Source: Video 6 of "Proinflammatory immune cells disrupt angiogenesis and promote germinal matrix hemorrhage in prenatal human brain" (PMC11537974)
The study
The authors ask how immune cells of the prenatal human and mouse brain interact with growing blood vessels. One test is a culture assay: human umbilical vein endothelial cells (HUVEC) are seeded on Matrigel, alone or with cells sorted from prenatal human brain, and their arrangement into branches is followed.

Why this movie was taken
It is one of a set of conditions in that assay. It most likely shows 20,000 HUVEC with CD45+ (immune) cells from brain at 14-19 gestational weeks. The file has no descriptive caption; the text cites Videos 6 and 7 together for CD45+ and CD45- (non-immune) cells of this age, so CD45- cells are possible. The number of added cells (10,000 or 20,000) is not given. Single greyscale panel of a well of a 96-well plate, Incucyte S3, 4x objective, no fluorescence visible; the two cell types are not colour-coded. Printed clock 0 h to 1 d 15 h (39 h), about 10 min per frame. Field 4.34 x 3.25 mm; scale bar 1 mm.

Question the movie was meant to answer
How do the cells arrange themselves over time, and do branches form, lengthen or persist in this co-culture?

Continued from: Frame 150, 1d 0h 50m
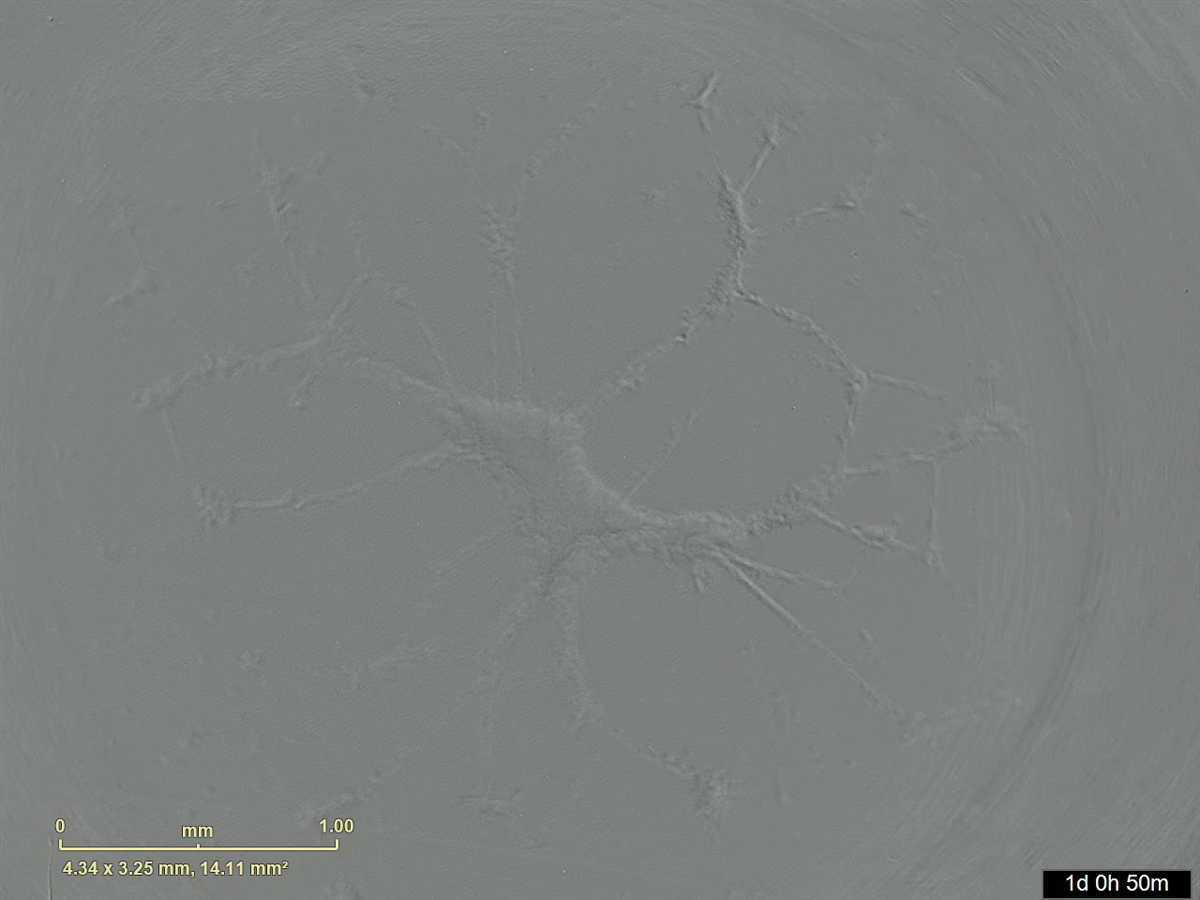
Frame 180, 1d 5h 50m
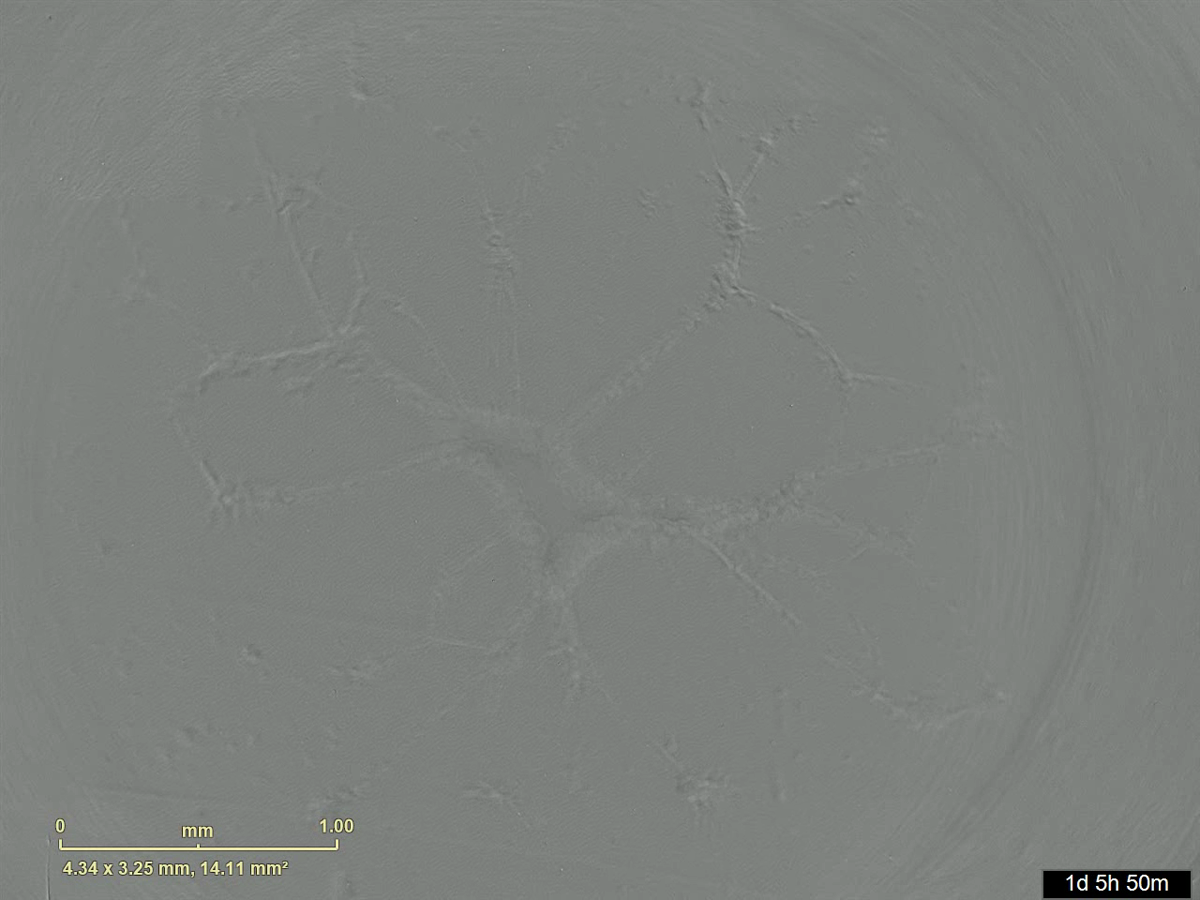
The endothelial network is losing long bridges across its lower half. The cord from the right arm to the lower-right cluster thins first; by about 3 h 20 min on day two it ends well short of its partner, and it stays separated when focus improves. The cord toward the cluster below, still a thin continuous line at 1 h 40 min, is reduced to two opposed stubs by the end of the interval. Actomyosin tension has probably outlasted adhesion where the fewest cells carried the load, although declining survival could also weaken these cords.

The free strand in the upper-right mesh now gives way too. Its tip, in place until about 25 h, draws back by about 0.25 mm and leaves a short remnant, probably because its hold on the gel failed. At the far left, both nodes creep inward by about 0.1 mm through the interval, yet the mesh stays closed, so here the attachment to the gel seems to slip before the cord breaks. The right arm and lower mass become slimmer.

The upper-right side cord is still joined to its junction at times by a faint line. The missing right side of the main loop was present at 5 h and also faded earlier with focus, so it cannot be called lost.

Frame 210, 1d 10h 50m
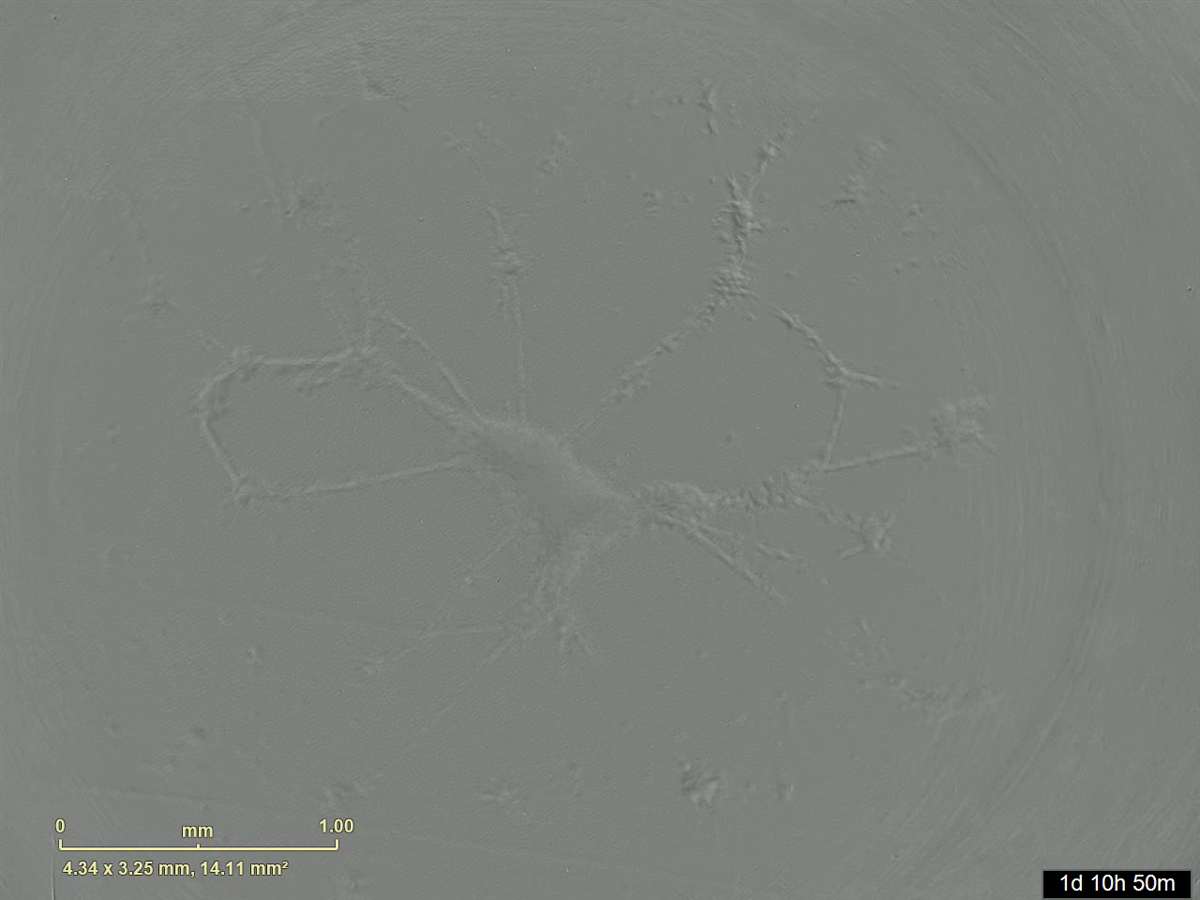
The endothelial network is shrinking toward a few thick, loaded cords while weak side branches detach. The far-left mesh stays closed, but its outer side moves inward by another 0.05-0.1 mm, so its anchors probably still slip through the gel; the right-hand cluster and the clump below it move inward by about 0.07 mm. The unattached cord from the right arm shortens by about 0.1 mm, and the free strand in the upper-right mesh can no longer be resolved, probably reabsorbed into the rim.

In the upper right, the side cord was still linked at 8 h 20 min on day two but is now gone, leaving an isolated clump. The main loop's right side reappears with focus, confirming it was not lost, but it thins after about 7 h 30 min. A gap, or very fine link, now separates the loop's top from its junction. Nearby cords look beaded, perhaps from tension drawing cells into clumps or from rounding as survival declines; this contrast cannot separate these. The brain-derived cells' role remains unresolved.

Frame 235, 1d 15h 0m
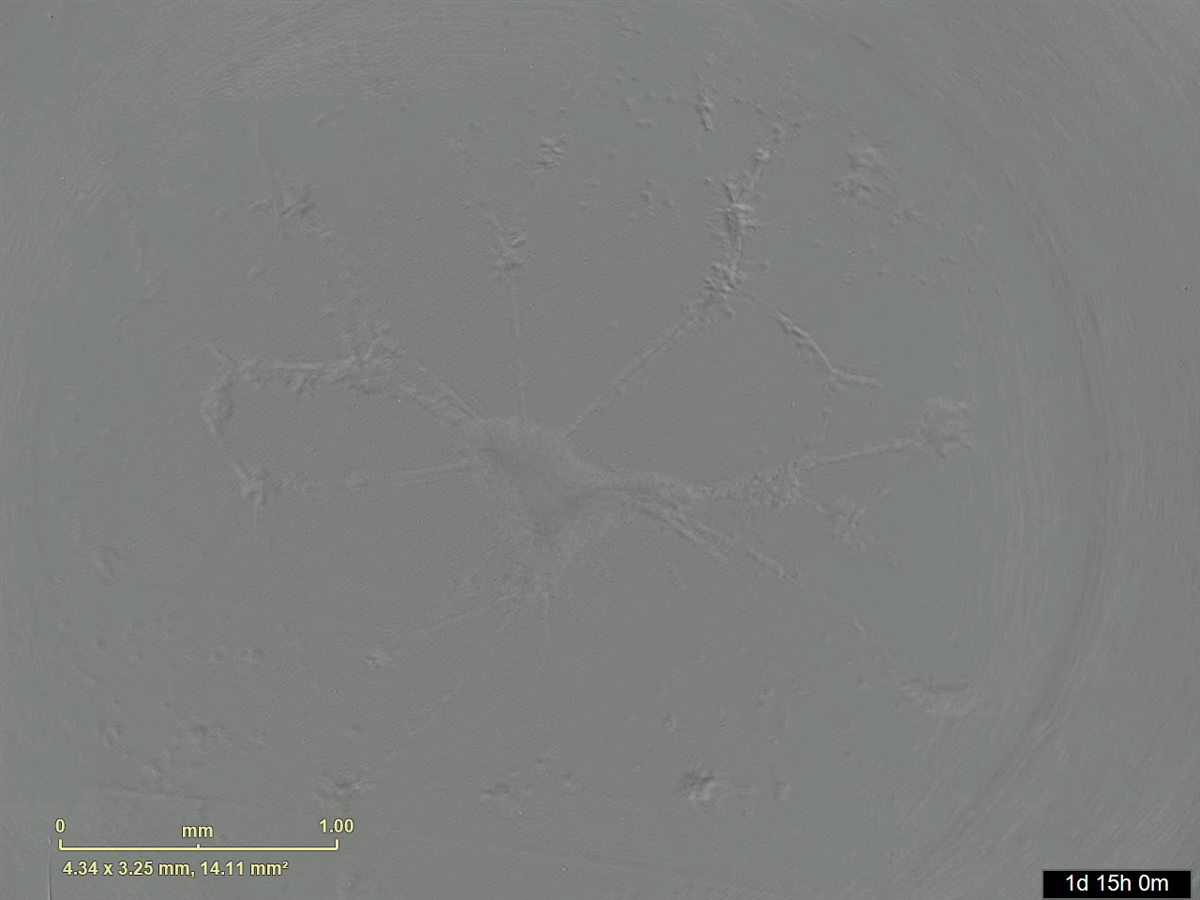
The endothelial network ends the recording reduced to a compact core with a few thick arms, and it is probably now losing its last large upper-right mesh. The loop's right side, a thin continuous cord up to about 14 h 50 min, is suddenly just a faint remnant, while the strands on either side of it stay well resolved. This is probably a break under tension, although the same cord has faded with focus before and no later frame can confirm it.

The remaining anchors creep inward: both sides of the far-left loop by about 0.03 mm, the right-hand cluster by about 0.05 mm and the clump below it by about 0.1 mm. The upper-right junction stays put. The lower of the two strands beneath the right arm also shortens, by about 0.2 mm. Sustained contraction with slipping gel adhesion explains this best, although declining survival may contribute.

The gap I noted at the loop's top still seems spanned by a fine link at times. Branches therefore formed within hours and the thick ones lasted to 39 h, but whether brain-derived cells prolonged them requires the other conditions.

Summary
HUVEC built this network mainly by adhesion and contraction, not by visible sprouting. At 0 h the cells were round, crowded in a central disc about 2.3 mm across with a cell-poor notch at its upper right, and scattered outside it. From about 20-30 min, rim cells and outlying clumps crept toward the centre together at about 7 µm per 10 min, before a network was visible. Over the first 1-2 h cells stuck together, and thin links and short strands appeared around bare patches. By 4-5 h most meshes were recognisable, and by 6 h 40 min narrow cords radiated from a contracting central mass to outer nodes.

The network then coarsened. The mass's long axis fell from about 1.7 mm at 6 h 40 min to 1.5 mm at 9 h 30 min; its area fell from about 1.0 mm² at 9 h 50 min to 0.5 at 19 h and 0.3 at 22 h 40 min. Thin cords stretched, broke and retracted, and neighbouring cords zipped together. Several outer anchors crept inward throughout. By 39 h a compact core with a few arms remained. Actomyosin tension working against integrin and cadherin adhesion probably drove this, with declining survival possibly contributing late. In other Matrigel cultures, cells and gel move together as holes grow, and narrow cords break and retract (PMC6834294).

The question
The movie answers the descriptive question clearly. Branches formed within hours (0 h 40 min versus 6 h 40 min). Cords lengthened as the central rim withdrew, mostly by being pulled out rather than growing outward. Persistence was selective: by 20 h some thin and outer links had failed, and at 39 h the left loop, upper-right arm and right arm remained while most lower bridges had gone. No frame after 22 h 40 min is sharply focused, so exact late branch counts are unreliable.

It does not answer whether the brain-derived cells helped, because they cannot be distinguished here and their identity is not certain. That needs HUVEC alone and the matched CD45+ or CD45- condition, with replicate wells.

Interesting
1. Early gaps may template the meshes. The cell-poor notch at the disc's upper right is there at 0 h, and the large mesh sits in the same place at 6 h 40 min. In other Matrigel cultures larger holes grow faster (PMC6834294). Companion wells settled differently: one as two patches (Video 7), which also condensed and lost cords, and one more evenly (Video 5), which kept many meshes at 39 h. Seeding could therefore confound comparisons between conditions. I am fairly sure of the location; test with micropatterned seeding and cell tracking.

2. The network seems to fail in two ways. Thin lower bridges broke, whereas the far-left loop stayed closed as its anchors moved inward. Cell-cell adhesion may be the weak point in the first and gel attachment in the second. I am confident of the movements, less so of the cause; test with traction force microscopy, laser cutting, and VE-cadherin or integrin blockade.

3. Unattached strands do not all retract at once. The broken cord below the mass shortened to a stub within about 6 h, whereas the strand in the upper-right mesh kept its tip nearly fixed to about 25 h, then shortened and could no longer be resolved by 35 h. A tip that still grips the gel may explain the delay; its cells may rejoin the rim, or die. I am unsure which; test with separate labels for HUVEC and brain cells plus a live death marker.

